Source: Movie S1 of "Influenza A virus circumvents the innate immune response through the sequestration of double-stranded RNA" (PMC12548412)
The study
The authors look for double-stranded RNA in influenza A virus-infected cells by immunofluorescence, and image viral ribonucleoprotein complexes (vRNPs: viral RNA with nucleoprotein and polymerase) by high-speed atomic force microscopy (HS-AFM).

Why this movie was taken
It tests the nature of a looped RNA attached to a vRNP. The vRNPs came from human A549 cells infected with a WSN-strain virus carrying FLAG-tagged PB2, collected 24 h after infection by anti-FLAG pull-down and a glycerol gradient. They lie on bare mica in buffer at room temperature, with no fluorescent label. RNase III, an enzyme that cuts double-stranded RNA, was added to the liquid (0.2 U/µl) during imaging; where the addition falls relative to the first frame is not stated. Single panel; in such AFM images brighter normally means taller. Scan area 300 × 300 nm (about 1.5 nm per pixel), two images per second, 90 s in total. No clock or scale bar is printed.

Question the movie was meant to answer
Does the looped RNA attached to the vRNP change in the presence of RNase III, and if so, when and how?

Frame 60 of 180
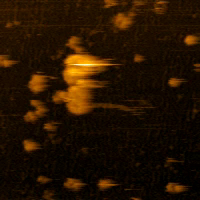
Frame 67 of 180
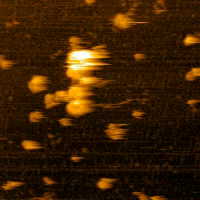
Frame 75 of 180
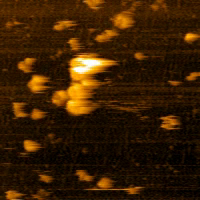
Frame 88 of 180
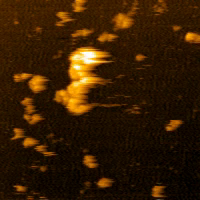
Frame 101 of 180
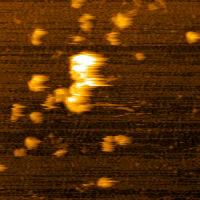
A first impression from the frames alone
The opened strand resists further trimming for at least 43 s. Seen: after opening, the tether repeatedly reaches about 80-95 nm. At 153 it is an almost unbroken strand about 95 nm long running to a particle cluster. No stepwise shortening is visible. Known from other work cited in the notes: RNase III kept shortening test-tube loops at lower concentration. Inference: the remainder may be partly single-stranded, protected by protein or mica, or the enzyme may be scarce. Alternatively the opening was not enzymatic.

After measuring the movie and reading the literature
The cut RNA strand probably shortens again later
In one molecule, after the viral RNA loop opened, the loose strand kept its length for about 50 seconds and then appeared to lose its outer part while a small particle sat on it, so the quiet spell does not show that the strand resists the enzyme.

What cannot be tested comes first: this is one molecule, without a matched no-enzyme movie and without a marker for the enzyme, so neither break can be assigned to RNase III from these files.

The first reader saw that the opened strand stayed long and inferred that it resisted the enzyme. The strand does stay long for 50 s. The loop is closed in frame 59 and open in 60. It measured 97-124 nm before; afterwards an arm of about 86 nm and a stub of about 22 nm remain, which favours one break near the upper attachment over an end letting go. Thin signal far from the rod is present in 92 of the next 101 frames.

The claim of no shortening then fails inside the reader's own window. At 157 a particle settles about 55 nm along the arm. A faint tail still waves beyond it up to 160. From 161 it is found in 1 of 20 frames, and while the particle is mostly off the strand at 166-171 only about 40-54 nm is visible. Imaging quality is unchanged, and the particle did not gain volume when the tail went, against the tail being gathered under it. Three results weaken this. The rod end moves towards the strand, and with a fixed base the before/after contrast shrinks, to 88/101 against 15/20 in one setting. A fixed image box still finds signal in 30% of late frames. A wider detector was too unspecific to decide. I hold the second break at 0.6.

Fig. 3E gives the clock the movie lacks: the loop opened 396-397 s after enzyme addition, and the strand was still long at 445 s. If the first cut took about 400 s, another 50 s without one is expected more than four times in five (inference). Persistence therefore says nothing about single strands, bound protein or mica. Magnesium buffer at room temperature and slow product release by this enzyme family make slow cutting unsurprising.

The same laboratory reported that RNase III cuts test-tube loops where it binds and shortens them step by step (PMC8271009). Here a particle also lies at each new end, yet contacts at 53 and 106-117 did nothing, and the particles are unidentified. Movie S2 has no enzyme.

Verdict: resistance is not supported. What is left is a probable, unreported second shortening at frame 161 in one infected-cell complex, a further case of a known behaviour.

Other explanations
1. Tail folded or bound under the particle: for, particle is there at 161-165 and 172-180; against, particle volume did not rise when the tail vanished (141-248 at 157-160; 239 at 161; 94-173 at 162-165, arbitrary units) and the strand stayed short at 166-171 with the particle mostly away. Grey scale varies between frames, so this is weak. 0.2.
2. Tail lifted or too mobile to image, or partly covered by the advancing rod end: for, streaky strand at 166-171, fixed-base controls; against, the tail was detected in 92 of 101 earlier frames and in 9 of 10 at 147-156 with the rod end equally far right for most of them. 0.2.
3. Tip force or collision broke the strand: bright scan-line spikes cross it at 157 and 164; no matched control exists. Movie S2 loop survives raised force in frames viewed. 0.2 for either break.
4. Opening was an end letting go, as under RNase A in 2021: stub and length sum argue against; the stub-area signal was not clean before opening. 0.15.
5. Genuine resistance (single strand, protein, mica): not needed for 50 s; not excluded for that interval. 0.1.
6. Weak enzyme conditions (5 mM MgCl2, room temperature, no manganese mentioned): compatible with slow cutting; the product's manganese preference is from memory, not confirmed.

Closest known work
Nearest: PMC8271009 (opened, text only; its figures and movies not seen). Same laboratory, in vitro loops, 0.02 U/ul RNase III, near-identical buffer: RNase III cut on binding and the RNA was further shortened by sequential binding; RNase A detached one end without digestion. Same: loop opening and later shortening with a particle on the strand. Left as new: only that one vRNP from infected cells appears to do this, with about 396 s and then about 50 s between events.
PMC4858673 (opened): product release limits E. coli RNase III at steady state; no imaging.
PMC9291653 (opened): structure of an engineered RNase III; no timing of long dsRNA cutting.
PMC8277814 (abstract only): single-molecule dicing by Dicer-2; different enzyme and method.

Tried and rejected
Automatic tracing from the rod edge started from the wrong lobe after 147; late values discarded. Horizontal base-to-end lengths understate bent strands at 148-156. Column-projection kymograph swamped by particles. Stub-area brightness before/after opening contaminated by the rod. Wide any-direction detector fires in 62% of pre-opening frames, so rejected as a test. Fixed-base versions weaken the contrast and are reported above. Particle-contact list includes near misses and misses loop contacts at 53 and 57-59 seen by eye. Strand height not attempted: grey scale changes between frames.

